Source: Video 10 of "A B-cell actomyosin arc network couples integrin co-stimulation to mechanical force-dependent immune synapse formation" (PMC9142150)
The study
The authors use super-resolution imaging of mouse primary B cells to examine actin and myosin at the immune synapse, the contact a B cell forms with an antigen-bearing surface, when the integrin LFA-1 is also engaged by its ligand ICAM-1.

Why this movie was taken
It is a high-magnification view of actin and antigen together in a small region of the pSMAC, the medial zone of the synapse, in one living, untreated primary B cell. The cell sits on a planar lipid bilayer carrying mobile fluorescent anti-IgM (red; binds the B-cell receptor and stands in for antigen) and unlabelled ICAM-1. Green is GFP-F-Tractin, reporting F-actin. The synapse centre lies below the field. TIRF-SIM, one image every 5 s for 400 s; clock in min:s. Scale bar 1 µm. White lines added by the authors mark actin arcs; blue, green and red lines are tracks of three antigen clusters. The last frame shows red only; the sequence seems to be replayed with different overlays, so the clock may restart.

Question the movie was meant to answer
How do antigen clusters behave over time in relation to nearby actin structures?

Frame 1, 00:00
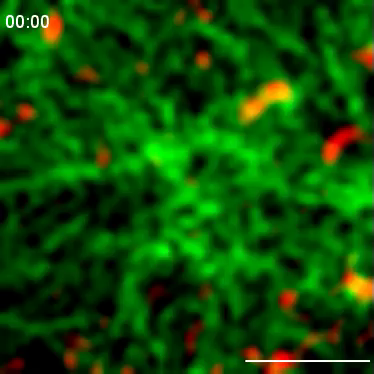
A mouse B cell has spread on a bilayer that mimics an antigen-presenting surface, and we are looking at about 3 µm of its contact zone. Its B-cell receptors bind the mobile anti-IgM and gather into microclusters, while its LFA-1 grips ICAM-1. From other work on B and T cells, LFA-1 engagement promotes formin-built actin arcs in the pSMAC. Myosin 2 contracts these arcs, and they move inward, helping carry receptor clusters to the synapse centre, where antigen accumulates. The movie asks whether individual clusters travel with nearby arcs, are pushed by them, or slip through them.

The cell already has an established synapse. F-Tractin shows a dense cortical meshwork with small actin-poor gaps, crossed by longer bundles; a few on one flank run roughly across the path to the centre, as arcs should. The receptors are already clustered: anti-IgM forms discrete spots and some elongated or paired bodies, more numerous toward the synapse centre, which fits earlier inward transport but does not prove it. Some clusters overlap F-actin, while others sit beside strands or at gaps, so the cell may couple to them in more than one way. Myosin is unlabelled, and one frame cannot show motion.

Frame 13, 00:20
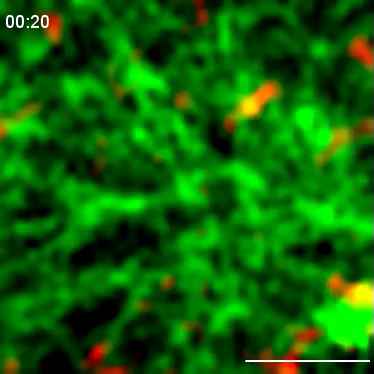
The cell's actin arcs are now moving inward. A bundle lying across the path to the centre, together with the bright actin node at its end, shifts about 0.25 µm in 20 s (roughly 0.8 µm/min) while the meshwork around it remodels. Myosin 2 contraction probably drives much of this, though flow from polymerisation farther out could contribute.

Receptor clusters respond unequally. One small anti-IgM cluster behind this bundle moves inward about 0.3 µm at a similar pace, as expected if moving actin carries it. Another small cluster, initially just behind the bundle, barely moves and dims as the bundle pulls away. The elongated cluster and one farther from the centre also stay almost still, so proximity to flowing actin does not guarantee transport; coupling may be weak or intermittent.

Beside a large cluster nearer the centre, a small F-actin focus grows into a dense patch by 00:20. Receptor signalling may be triggering local, perhaps Arp2/3-driven, assembly, but actin gathered by flow would look similar.

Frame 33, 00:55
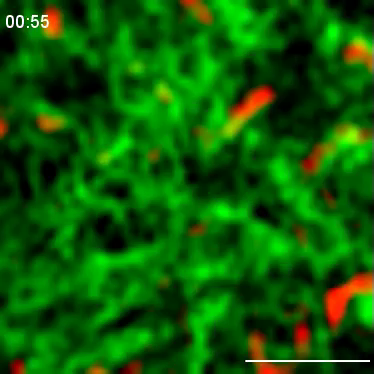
The cell keeps its pSMAC actin flowing inward while turning it over. The arc followed earlier advances another 0.4 µm or so toward the centre in 35 s (about 0.7 µm/min), and the surrounding meshwork travels at a similar pace, so the whole network flows, not only the arcs. Around 00:35 the arc joins the neighbouring bundle in one curve, but by 00:55 this link has broken up into meshwork, leaving a shorter bundle. Steady travel with changing connections fits myosin 2 contraction of a network that is also disassembling.

Receptor clusters still couple unequally to this flow. One small anti-IgM cluster farther out drifts inward about 0.3 µm, somewhat slower than the arc. Another, on one flank, barely moves until 00:30 and then shifts about 0.25 µm, mostly sideways; actin around it also has a sideways component, so it has probably just been caught. Two fainter clusters behind the arc stay put as it leaves them. The elongated cluster lengthens toward the centre with its outer end nearly fixed, perhaps pulled by actin at one end and anchored at the other, though merging with a small neighbour could contribute.

The dense F-actin patch beside the large cluster shrinks to a remnant at the field edge, and the cluster now extends into its place. The patch was either a brief assembly burst or was displaced sideways.

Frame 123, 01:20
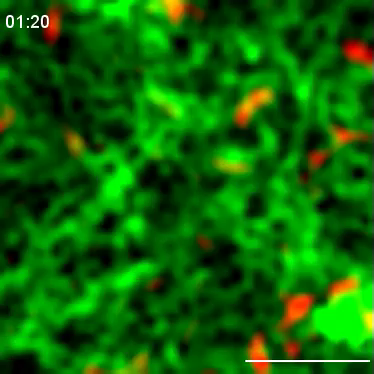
The cell is pulling larger receptor aggregates apart while actin carries some pieces inward. The inner tip of the elongated anti-IgM cluster separates and, possibly joined by its small neighbour, moves about 0.3 µm toward the centre (roughly 0.7 µm/min). It ends lying crosswise with dense F-actin just behind it, while the outer part stays put. This favours the earlier idea of one end being pulled and the other anchored, and fits sweeping by an arc.

The flank cluster now lies on an author-marked arc and travels about 0.25 µm inward and along the arc, so it probably moves with it. Two small clusters beside the central bundles barely move, so coupling remains selective.

The large cluster near the centre thins at its middle and splits. The dense F-actin patch then returns beside the pieces, reaching about the size it had at 00:20. Because it expands after the thinning, it probably did not start the split. Its return suggests repeated assembly, perhaps driven by receptor signalling, though actin entering from outside the field would look similar.

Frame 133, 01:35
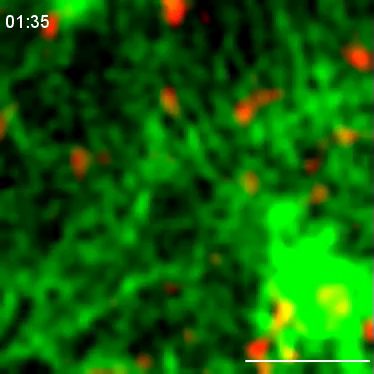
The cell is rapidly extending the dense F-actin patch near the centre, against the inward arc flow. Its outer edge advances about 0.4 µm by 01:30, and a lobe reaches another 0.3 µm by 01:35 (together nearly 3 µm/min, several times arc speed and in the opposite direction). This weakens the earlier idea that flow gathers the actin. Local branched assembly seems likelier, though an actin-rich membrane fold pressing into the thin TIRF layer is possible. The patch is saturated, so its actin content cannot be compared.

The split receptor cluster survives: actin overlaps one piece, while the other moves slightly aside before actin overlaps it too. The patch therefore does not sweep them outward with its edge.

Elsewhere, the crosswise fragment rounds up and moves inward about 0.2 µm, as does a small cluster farther out, both near arc pace. A third cluster stays put as its overlapping actin strand disappears, again suggesting selective coupling.

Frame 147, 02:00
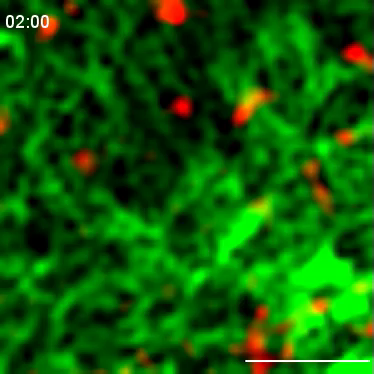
The cell is dismantling the dense F-actin patch near the synapse centre almost as fast as it built it. The patch holds until 01:40, but by 01:50 its outer lobe has shrunk back about 0.5 µm (roughly 3 µm/min), and by 02:00 the rest has split into islands. Such rapid loss fits a burst of branched assembly followed by severing and disassembly, although an actin-rich fold lifting away could also explain it. The receptor cluster inside the patch stays almost in place as actin clears around it, so neither growth nor collapse of the patch transports it.

Farther out, F-actin condenses by 01:55 into a thick bundle just inward of a small anti-IgM cluster, which moves inward only about 0.15–0.2 µm over the interval and remains at the bundle's outer end. It may be tethered to the bundle and pulled, or may have nucleated the actin itself.

Two neighbouring clusters stretch toward each other and briefly appear linked, but hardly advance. The elongated cluster also stays put despite gaining overlapping actin, so contact alone still does not ensure transport.

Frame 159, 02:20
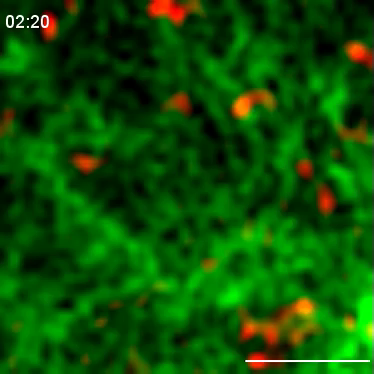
The cell finishes dismantling its dense F-actin structures and returns this region to finer meshwork. The thick bundle breaks up within 5 s, and the islands near the centre shrink until they are largely gone by 02:15, though bright actin remains at the field edge. Such loss fits severing and depolymerisation, but fragments dispersing or lifting out of the TIRF layer could look similar.

The small anti-IgM cluster at the bundle's outer end still moves inward about 0.15 µm by 02:15 (roughly 0.6 µm/min), near arc pace. The thick bundle is therefore not needed for continued transport; the surrounding meshwork, which still overlaps the cluster, may carry it. By 02:20 it has become two faint spots, probably fragments of a weakly held cluster.

Near the centre, receptor pieces that had split draw together sideways and join into a branched aggregate as actin clears. Dense actin may have kept them apart, though crowding could also join them. Farther out, the elongated cluster bends without advancing, and the briefly linked pair separates again.

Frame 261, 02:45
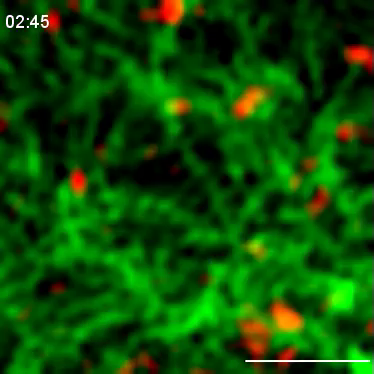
The cell reorganises its fine meshwork into more distinct bundles, including nearly parallel, arc-like ones running across the path to the centre in the inner part of the field. Larger actin-poor gaps open behind them. Myosin 2 probably gathers and aligns existing filaments, though new formin-built arcs flowing in would look similar.

The flank cluster, which rode a marked arc at 01:00–01:20 and then stalled from about 01:40 to 02:20, moves again, travelling about 0.15 µm inward in 25 s (roughly 0.4 µm/min, about half the speed of the actin flow). At 02:25 the authors mark an arc just behind it, which fits sweeping from the rear, but that arc cannot be followed clearly to 02:45, so pulling by actin ahead remains possible. The actin kept flowing inward during most of the stall, so the cluster probably slipped before being caught again.

The two faint spots merge again and drift inward about 0.1 µm with overlapping F-actin, so the earlier apparent fragmentation was reversible. The elongated cluster straightens without advancing.

Near the centre, the branched aggregate condenses into two compact bodies, while the neighbouring dense actin patch expands and then breaks into separate remnants. Receptor aggregates therefore keep changing shape and connections as the actin turns over.

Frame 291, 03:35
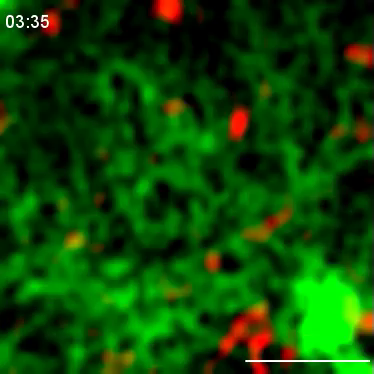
The cell redirects its pSMAC actin flow. Until about 03:10 the network moves inward at roughly 0.5–0.75 µm/min, but from about 03:20 it also slides sideways toward the flank, at about 0.7 µm/min by 03:30, while nearer the centre its inward movement fades. Several clusters stay fixed meanwhile, so the cell itself is not drifting. Uneven myosin 2 pulling is a likely cause, but myosin is unlabelled. The transverse bundles of the inner part loosen by 03:10, and bundles farther out run mainly along the path to the centre.

Coupled receptors follow the new direction. The flank cluster moves inward about 0.4 µm by 03:10 (roughly 0.9 µm/min, near arc pace), then turns sideways with the actin and gains little inward distance. The central small cluster moves about 0.25 µm sideways after 03:10. The long-stalled elongated cluster leaves a small outer remnant and its compact body shifts obliquely by about 0.15 µm, supporting release from an outer anchor. Coupling stays selective: dense actin shifts inward past one cluster that hardly moves.

Near the centre, two receptor bodies join into a ring that later opens. The dense F-actin patch shrinks, then expands strongly after 03:20 without displacing the ring, suggesting another assembly burst, although actin-rich membrane entering the TIRF layer remains possible.

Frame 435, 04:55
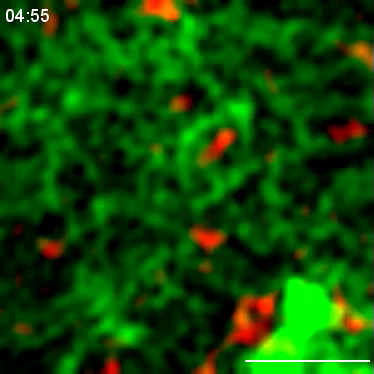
The cell's actin flow stalls and then recovers. The sideways slide dies away by about 04:05, and for some 20–30 s the network barely moves inward (about 0.1 µm/min, even slightly outward near the centre). By 04:45 inward flow is back to about 0.5 µm/min. Bundles seen from 04:15 to 04:30 run mostly along the path to the centre, so most are not arcs. Long oblique ones are clear at 04:50, beside an author-marked arc, and most look like meshwork again 5 s later. A pause in contraction could explain the stall, but nothing here reports it.

The flank cluster largely follows the flow. It slides about 0.2 µm sideways by 03:55, waits until about 04:15, then moves inward about 0.12 µm by 04:40 (0.3 µm/min). It then stops although the actin speeds up. It lies just inward of the arc marked at 04:50, but no push by that arc is visible yet.

The elongated cluster shifts obliquely inward about 0.2 µm by 04:15, partly along the slide, then stays put while bundles form beside it and curve around it, perhaps corralling it. Two receptor clusters join into a curved body that folds into a compact one, mostly through sideways movement matching the slide, so lateral actin flow probably helps clusters coalesce.

Near the centre, the dense F-actin patch shrinks and re-expands while the adjacent aggregate opens, compacts and becomes ring-like again. A brief F-actin patch farther out, without a large cluster beside it, weakens the idea that large receptor clusters are required to trigger such assembly.

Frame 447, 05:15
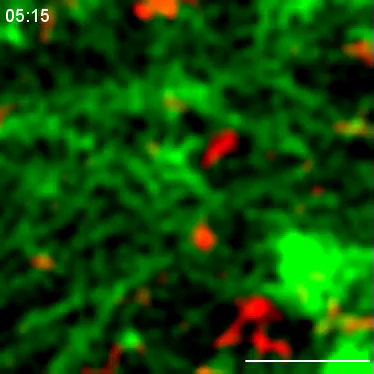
The cell is aligning its actin into nearly parallel bundles that run across the path to the centre, most clearly on one flank, within about 20 s of the meshwork seen at 04:55. Inward flow continues throughout at about 0.5–0.6 µm/min, so the network keeps moving while its order changes. A small receptor cluster on that flank drifts inward about 0.1 µm as the bundles form, slower than the actin around it.

Nearer the centre, a small piece of anti-IgM leaves a stationary parent cluster and moves inward about 0.15–0.2 µm in 15 s (near arc pace) while dimming. Actin may be pulling off a weakly held fragment.

The elongated cluster stays put even after the curved bundles around it dissolve and an actin-poor gap opens beside it. This weakens my corralling idea and favours another anchor, or simply too little coupling to actin.

The dense F-actin patch advances outward about 0.35 µm in two bursts while losing its inner connection, as expected of assembly ahead and disassembly behind, though a moving membrane fold could look similar. A faint cluster at its edge becomes overlapped rather than pushed outward. Beside it, the receptor ring opens into a branched aggregate as nearby actin clears.

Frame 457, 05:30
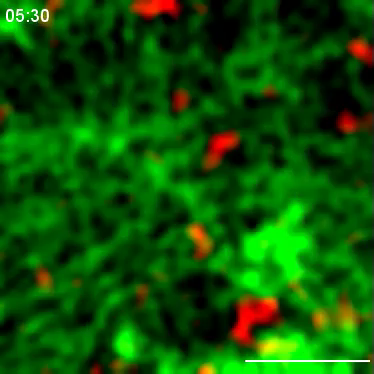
The cell extends the dense F-actin patch once more and then takes it apart. A narrow lobe advances about 0.2 µm outward by 05:25 (over 1 µm/min, again against arc flow). By 05:30 the body has opened into branches and islands while the lobe's tip holds its position. Loss within the body rather than retreat from the edge favours severing and disassembly over simple sliding, though an uneven membrane fold lifting away remains possible.

Nearer the centre, one arm of the branched receptor aggregate separates as a second dense F-actin mass spreads over it. The arm stays nearly in place, so actin again covers receptors without sweeping them outward. The remaining aggregate shortens into a compact, bent body.

Bundles stay roughly parallel on one flank, where a small cluster moves inward about 0.13 µm (roughly 0.5 µm/min), close to the 0.6 µm/min of the actin there. Farther out, two clusters lose their overlapping actin and make no inward progress, while the elongated cluster bends but stays put. Actin flows past these at a similar speed, so what distinguishes them is probably how firmly they couple to it rather than whether actin is moving nearby.

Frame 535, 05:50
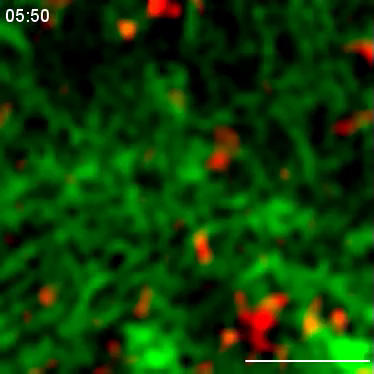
The cell finishes dismantling the dense F-actin patch near the centre, leaving fine meshwork and, by 05:50, a faint band across the path inward. The second dense mass clears from the neighbouring receptors too, and the arm it covered rejoins the aggregate as a ring, which then opens into a branched body. As at 02:20, receptors reconnect as actin clears, so dense actin may hold pieces apart. Two clusters nearby also join briefly, with thin extensions, then separate.

Assembly shifts elsewhere: an F-actin focus without a large cluster beside it swells into a compact body, then loosens, again suggesting that such bursts do not require large receptor clusters.

On the flank, a small cluster just inward of an author-marked arc moves inward about 0.14 µm (roughly 0.4 µm/min), slower than earlier arcs. This fits sweeping from behind with some slippage. Farther out, the elongated cluster compacts and re-extends without net advance, and a small one gains overlapping F-actin yet stays put.

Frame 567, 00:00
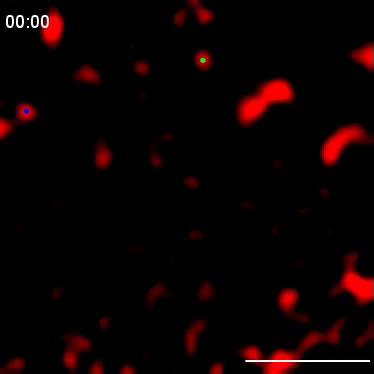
Ordered actin returns in the last 50 s of the first pass. The cell gathers its meshwork into long, nearly parallel bundles by 06:25, while the compact F-actin body and most of the dense mass near the centre disassemble. The faint band seen at 05:50 thickens and moves inward about 0.2–0.25 µm (roughly 0.3 µm/min, slower than the early arcs) until it overlaps the outer edge of the large receptor aggregate. The aggregate opens into rings but does not advance, so it may resist the arc, which could explain the slowing.

Receptors again respond unequally. The small flank cluster advances about 0.25 µm by 06:20, briefly splitting into two pieces at 06:00, and then stops although nearby bundles still creep inward and probably slip past it. A cluster farther out advances about 0.3 µm, slowing after 06:15, although only sparse actin surrounds it; fine filaments may suffice. The elongated cluster stays put, even as it briefly gains overlapping F-actin.

The clock then restarts and actin is no longer shown. The jump in cluster positions is therefore replay, with two clusters now marked for tracking.

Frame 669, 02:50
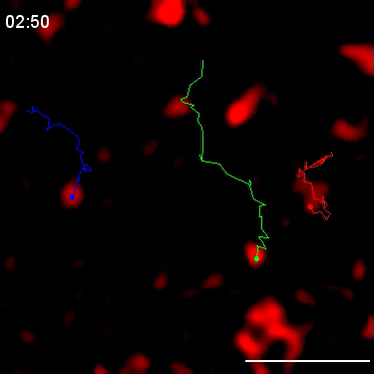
With tracks now running along individual clusters, the cell's receptor transport looks like repeated catching and release by the inward flow. The central small anti-IgM cluster advances about 1.6 µm inward in 170 s, near arc pace for the first 30 s (about 0.7 µm/min) and slower in the last 30 s. The flank cluster gains only about 0.7 µm: it barely moves until 00:30, advances until about 01:45, stalls until 02:20, then resumes at about 0.5 µm/min. In the first pass the actin kept moving inward through both of these pauses, at about 0.8 µm/min early and 0.4–0.6 µm/min later, so the cluster slipped rather than waiting for the flow. A third, tracked from soon after the start, shuttles beside a curved cluster, moves inward and then partly reverses. Selective coupling is therefore probably also intermittent within single clusters.

The central track turns sideways after about 01:15, as its cluster meets the crosswise fragment noted earlier. Merging may contribute to that step, as well as transport.

The elongated cluster remains nearly in place, while the large aggregate near the centre splits and rejoins as a branched ring.

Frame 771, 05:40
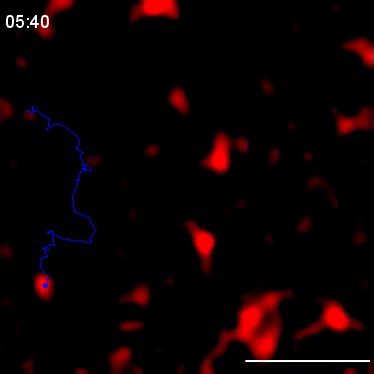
With each cluster now traced, the cell's actin flow is seen to steer as well as pull its receptors. The flank cluster runs inward about 0.33 µm by 03:15 (0.8 µm/min, arc pace), turns sideways, makes no inward progress until 04:15, then creeps about 0.4 µm further inward by 05:40. In the first pass the actin itself slid sideways toward this flank from about 03:20 to 04:00, then almost stopped until about 04:20 before inward flow resumed. The cluster's turn and stall therefore probably reflect redirected, then paused, flow more than loss of bundle order, though actin is hidden in this pass.

The central cluster shifts about 0.4 µm the same way by 03:45 with almost no net inward gain. The third cluster leaves its parent and stretches toward it, covering about 0.45 µm obliquely inward in 30 s (0.9 µm/min). They form one curved body by 04:15, which compacts by 05:10. A sideways slide acting on all three probably helped these two meet, so inward transport and merging are partly separate processes. Their tracks end while receptors remain, probably because the merged clusters lose separate identities.

The elongated cluster shifts obliquely inward about 0.3 µm between 03:15 and 04:15, then nearly stalls.

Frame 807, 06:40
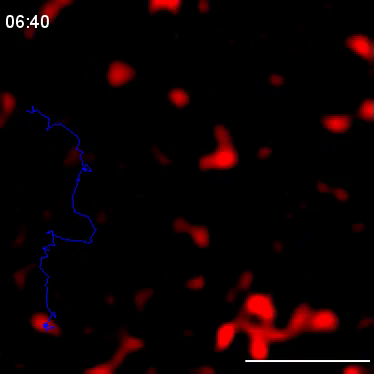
The cell gives the flank cluster one last inward run, then the cluster slips. It advances about 0.2 µm in 30 s by 06:10 (0.4 µm/min), with an inner piece briefly separating and leading at 06:00, creeps a little farther by 06:20 and then only jitters. In the first pass, an author-marked arc lay just behind it at the start of this run, and long parallel bundles were present by 06:25, when it had stalled although actin on that flank still crept inward at about 0.3–0.4 µm/min. Ordered, moving actin is therefore not enough; coupling must matter too. Over the whole track the cluster gains about 1.7 µm in 400 s, averaging only about 0.26 µm/min, as expected of intermittent transport.

A receptor body nearer the centre stretches until an inner piece hangs by a thin neck, moving about 0.15 µm in 10 s, also near arc pace, while its outer part stays. This again suggests uneven pulling.

Beside it, the large aggregate links to its neighbour by 06:10. They remain bridged as the ring within the aggregate closes and reopens, so receptors can coalesce while still being remodelled.

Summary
The B cell gathers anti-IgM-bound receptors into clusters while LFA-1 holds ICAM-1. Its whole pSMAC actin network flows inward, arcs and meshwork alike, at about 0.6–0.9 µm/min early on and more slowly nearer the centre, probably driven by myosin 2, which is unlabelled here. The flow is not constant: from about 03:20 to 04:00 the network slides sideways, then barely moves inward until about 04:20, and recovers by 04:45. Receptors are transported intermittently. The flank cluster travels about 1.7 µm inward in 400 s, in runs separated by stalls and a sideways step. The elongated cluster gains less than 0.5 µm, and several others hardly move while actin passes them.

The actin turns over throughout. Bundles running across the path to the centre are clearest around 00:10–00:40, 02:40–03:00, 05:00–05:25 and after 06:10; between these, meshwork or bundles along the path prevail. Near the synapse centre, a dense F-actin patch expands outward by 01:35 and falls apart by about 02:05. It regrows from about 03:20 and, after shrinking near 04:00, persists with changing size until about 05:30. Receptor aggregates there split, form rings and rejoin, and neighbouring bodies are bridged by 06:40. Clusters farther out also merge.

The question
Partly answered. Some clusters move with nearby actin. The flank cluster lies on or just inward of all four author-marked arcs (01:00, 02:25, 04:50 and 05:40), so these show one cluster meeting successive arcs. It travels with the first and moves inward near the second and fourth, but has just paused at the third. When the actin slides sideways, the flank and central clusters turn the same way, and inward progress stops while the flow pauses. This is the clearest sign that actin movement carries them. Other stalls occur while actin keeps flowing past, so proximity does not guarantee transport. In other B cells, receptor clusters also moved at a speed similar to surrounding actin (PMC6591008).

The movie supports arc- and network-associated transport with slippage. It cannot prove force or separate sweeping from pulling: it shows one small region of one untreated cell, without labelled myosin or perturbation, and the tracked clusters were selected.

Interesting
1. Dense F-actin patches extend against the flow, at about 3 µm/min (01:20–01:35), without sweeping receptors outward. They may be Arp2/3-driven bursts: in other B cells actin foci are Arp2/3-built, meet antigen clusters by chance and do not need antigen stimulation (PMC6917489). The movement is clear; the cause is uncertain, since a membrane fold could look similar. Test with a membrane marker, labelled Arp2/3 and acute CK-666, and with a calcium or Syk reporter to ask whether signalling precedes them.

2. Receptor aggregates open into rings, split and rejoin, often reconnecting as dense actin clears (02:20, 05:50). Actin may hold pieces apart, keeping aggregates fluid. I am confident of the reshaping, less of actin's role. Test with single-receptor tracking, acute actin depolymerisation and antigens of different valency.

3. The flow turns sideways and then pauses for tens of seconds, and two small clusters merge during this episode (03:20–04:15). Uneven RhoA or myosin 2 activity around the synapse could explain it, as could uneven arc supply. The change of flow is clear, but it happens once and its cause is unknown. Test by mapping whole-synapse actin flow alongside myosin 2A and a RhoA sensor, with para-nitroblebbistatin or formin inhibition.

